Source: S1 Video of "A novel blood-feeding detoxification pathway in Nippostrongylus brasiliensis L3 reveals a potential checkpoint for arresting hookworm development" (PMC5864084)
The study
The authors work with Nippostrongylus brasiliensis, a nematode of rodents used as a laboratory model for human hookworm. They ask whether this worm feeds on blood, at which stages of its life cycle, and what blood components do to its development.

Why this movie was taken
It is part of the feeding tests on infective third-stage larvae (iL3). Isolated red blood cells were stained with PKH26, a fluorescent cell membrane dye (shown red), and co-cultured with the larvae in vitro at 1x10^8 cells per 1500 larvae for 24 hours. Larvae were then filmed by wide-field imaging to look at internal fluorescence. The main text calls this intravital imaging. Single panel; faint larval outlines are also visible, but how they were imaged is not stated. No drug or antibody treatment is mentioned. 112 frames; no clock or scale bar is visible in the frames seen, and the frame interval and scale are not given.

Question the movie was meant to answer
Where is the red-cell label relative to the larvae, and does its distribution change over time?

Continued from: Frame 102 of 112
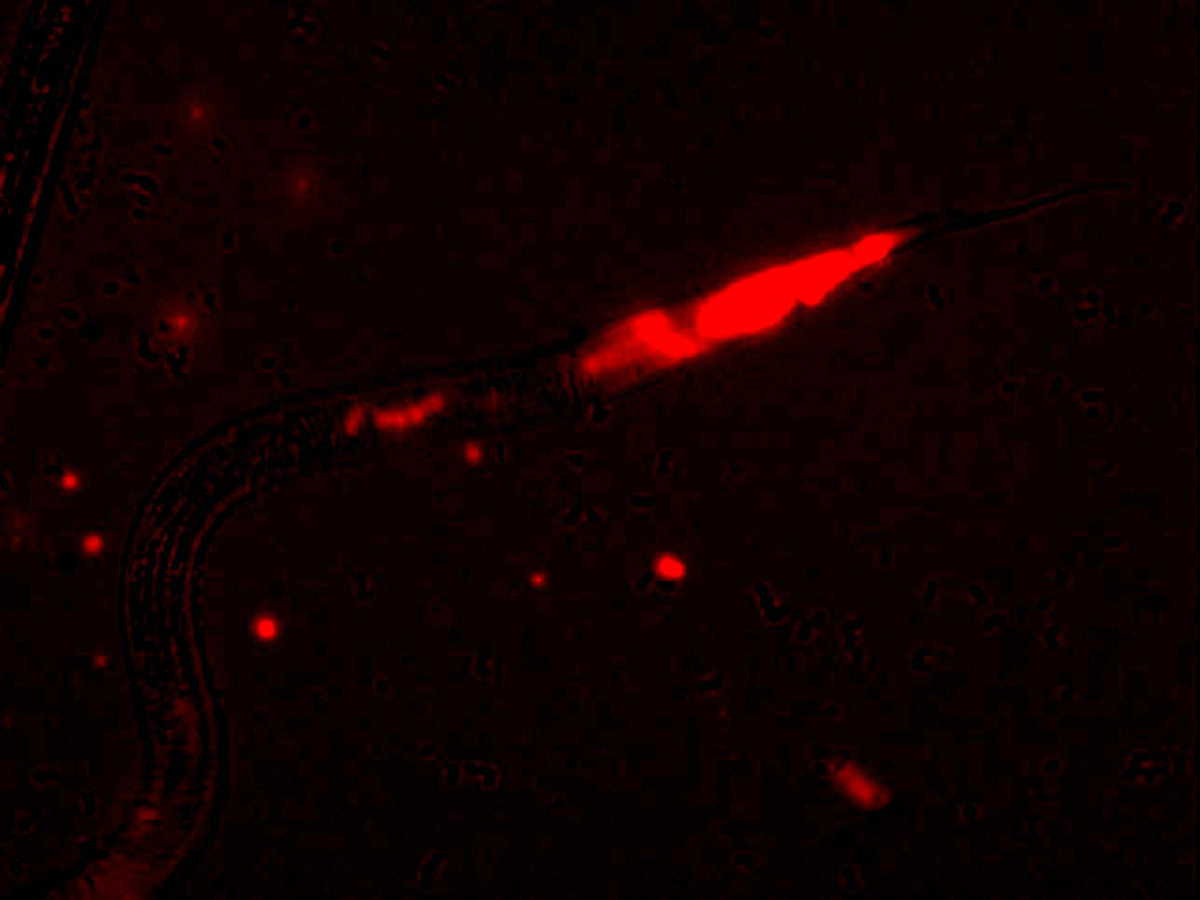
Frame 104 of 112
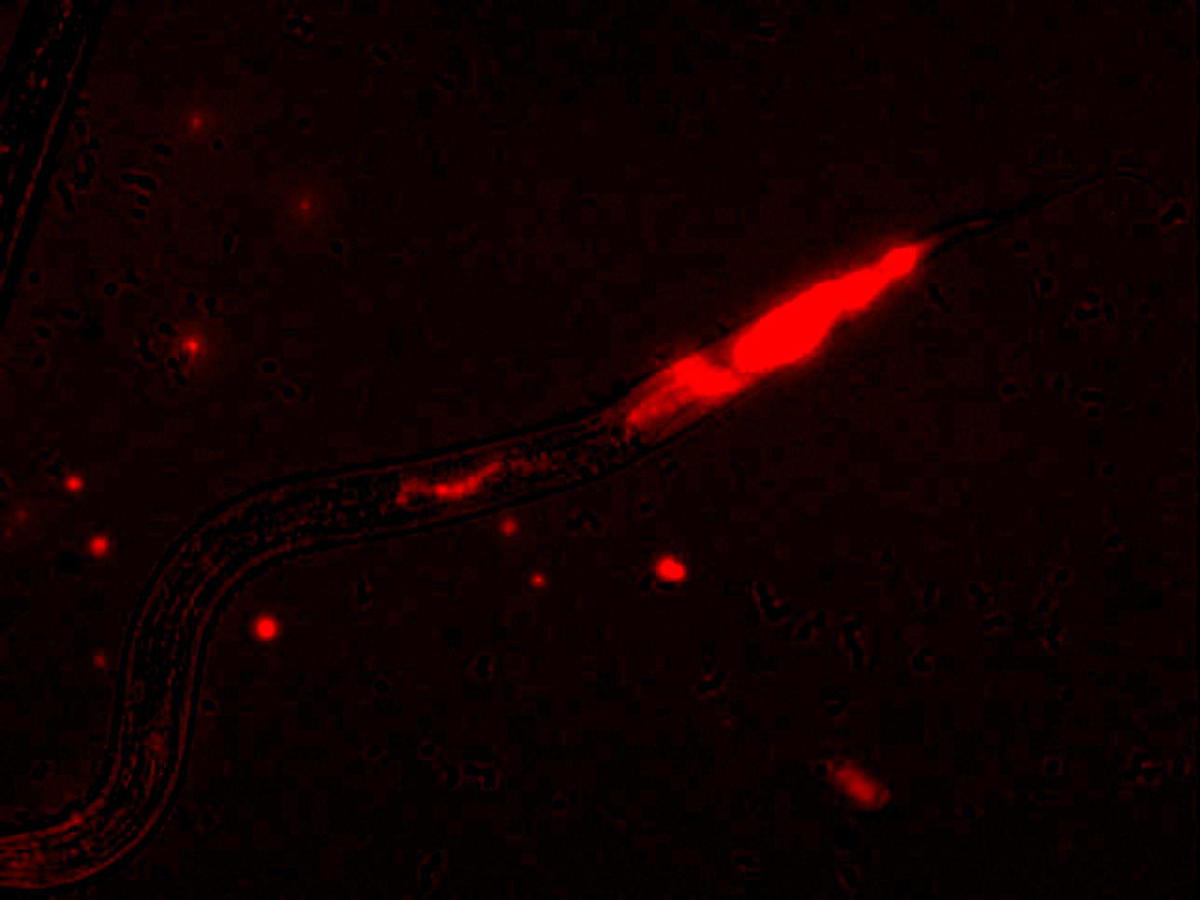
The larva straightens the junction behind its heavily labelled end and swings its middle sideways, slowly and then faster, forming a clearer S. Alternating contraction of longitudinal muscle along the body probably drives this, and the whole length still slips slightly toward the labelled end.

As the kink relaxes, the transverse lines disappear and the body walls run smoothly into the labelled region. The lines were therefore more likely compression wrinkles, so they no longer count as evidence that the larva ends there. The granular fringe resolves into lengthwise streaks, which could be membrane material along gut folds or between body and sheath; the mass is still not firmly placed in the lumen.

The PKH26 deposits keep nearly the same spacing through this step, so the packet's slip toward the mass has paused, while its beads join into one irregular string between the walls, fitting soft contents. A spot just outside the wall moves with the sweep, either pushed or loosely attached, and several nearby cells drift slightly, probably dragged by displaced medium.

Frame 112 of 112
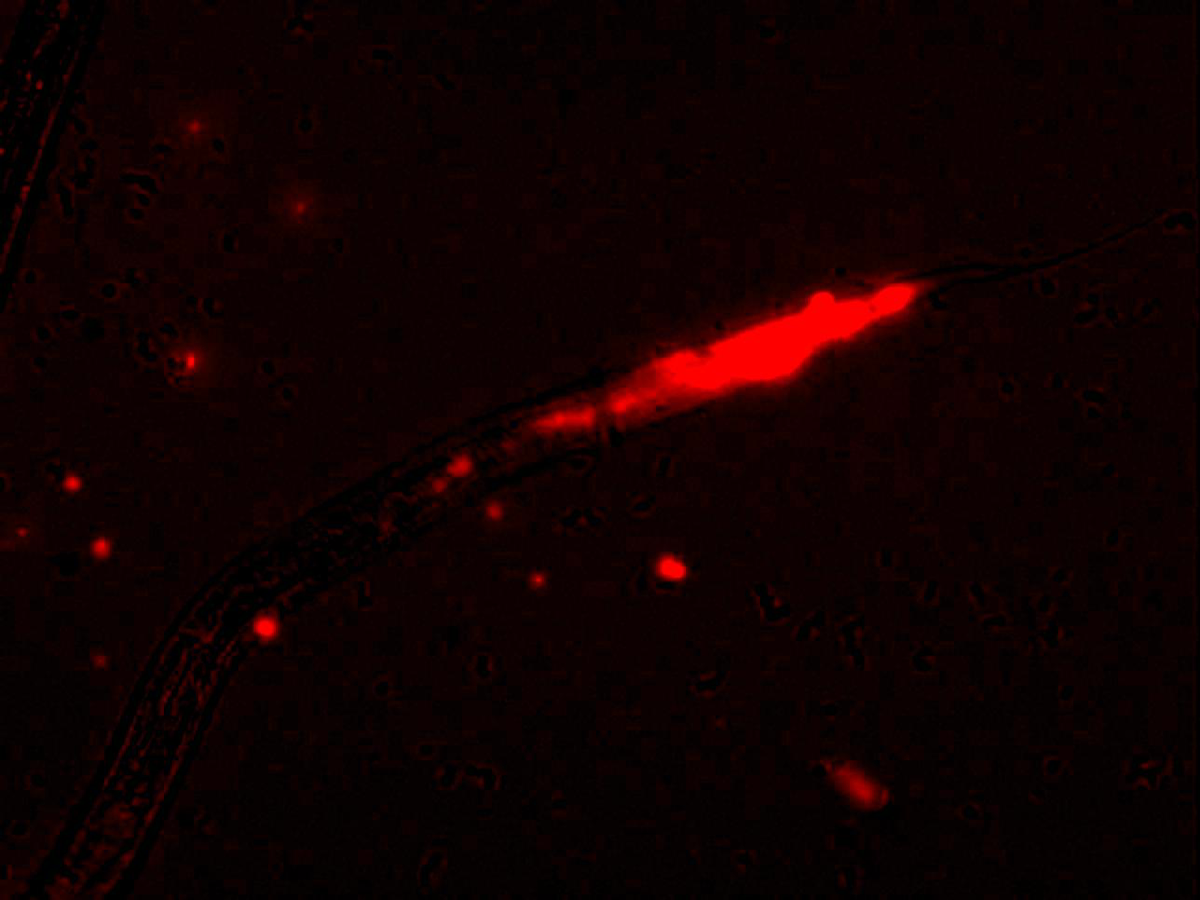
The larva straightens its S as muscle relaxes or contraction shifts along the body, and PKH26-labelled material redistributes inside it. During the fast straightening, the small packet breaks into a string of beads, and its leading edge crosses more than one and a half body widths of nearly unlabelled gut in about two frames, reaching the large mass. A middle bead then moves from the packet side to join the bead nearer the mass, while the rear bead keeps its distance from the tapered end. The slip that began before frame 102 has resumed and gone further. Soft material squeezed along a continuous gut by body-wall contraction fits best, probably tailward and resembling the second larva. Fixed surface label should not divide this way.

The cell that had ridden beside the mass reappears, now on the opposite side of the body, so it was not taken up. The mass keeps its lopsided outline, so the larva has not rolled by half a turn; the cell more likely passed above or below the body as it swept across, and was only loosely held. A final quick swing blurs the mass and brings back a transverse line, probably a wrinkle.

The movie supports labelled material in the gut, but shows no swallowing, and sheath-trapped label remains possible at the mass.

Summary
A feeding nematode pumps food through its pharynx into a straight gut, where body-wall movement can help shift the contents. Three fields, probably three larvae, are shown after co-culture with red cells; no frame interval is given. In the first (frames 1–44), longitudinal muscle bends and slides the larva. Its paired masses, streak and small spot keep their order, but the streak-to-spot gap changes from about one and a half body widths (frame 15) to nearly three (frame 28) and back to under two (frame 44). In the second (frames 45–86), the label nearer the beads first gathers toward the blunt end (frames 50–64). The streaks then rush three to four body widths toward an intense mass, mostly at frames 69–72, and draw alongside the beads by frame 86, while bead-to-mass spacing holds. In the third (frames 87–112), a large mass lies before a fine taper. A smaller packet slips toward it at frames 100–101, then breaks into beads that reach it by frame 107. Body-wall contraction probably squeezes these contents to and fro, perhaps with a tailward bias. Free cells mostly stay put, and no swallowing is seen.

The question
Partly answered. PKH26 label is concentrated in discrete deposits associated with the larvae, some clearly between the body walls (frames 1, 28, 90, 112), with the heaviest mass near a tapered end in the first and third. Its distribution changes in all three: modestly and reversibly in the first, strongly in the second (frames 50–86), and toward the mass in the third (frames 100–112). This favours mobile gut contents over fixed surface stain. However, wide-field imaging, rolling and a possible loose sheath leave the largest masses unplaced. PKH26 can also form particles that are not labelled membrane (PMC12087298). The fields are separate, without an unexposed or dye-only control, so uptake, its timing and intact-cell ingestion are not shown.

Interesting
1. The heaviest label lies before a fine taper in two larvae (frames 28, 112). It could be rear-gut accumulation or dye trapped in a retained sheath. I am confident of the pattern, unsure of the cause. Confocal sections with sheath and gut markers, comparing sheathed and exsheathed larvae, would test this.

2. Label shifts in both directions (frames 15–44 and 50–86), with fast steps at frames 69–72, 100–101 and 105–107. Locomotory bending may move gut contents passively. Alternatively, a dedicated contraction sequence may do it: in C. elegans, rear and then front body-wall contraction drives contents headward and then tailward (PMC9492717). I am fairly confident of the movement, not of its cause; sheath slippage could contribute. Track beads in 3D against body landmarks, with and without paralysis, and test for a regular rhythm.

3. Label marks the blunt tip of the second larva (frame 64) and a tip of the first (frames 1, 28). It could be material at the mouth, or cells or dye stuck outside. Confidence that this is feeding is low. Film the pharynx at high magnification, and compare pumping larvae with killed larvae and with free dye.

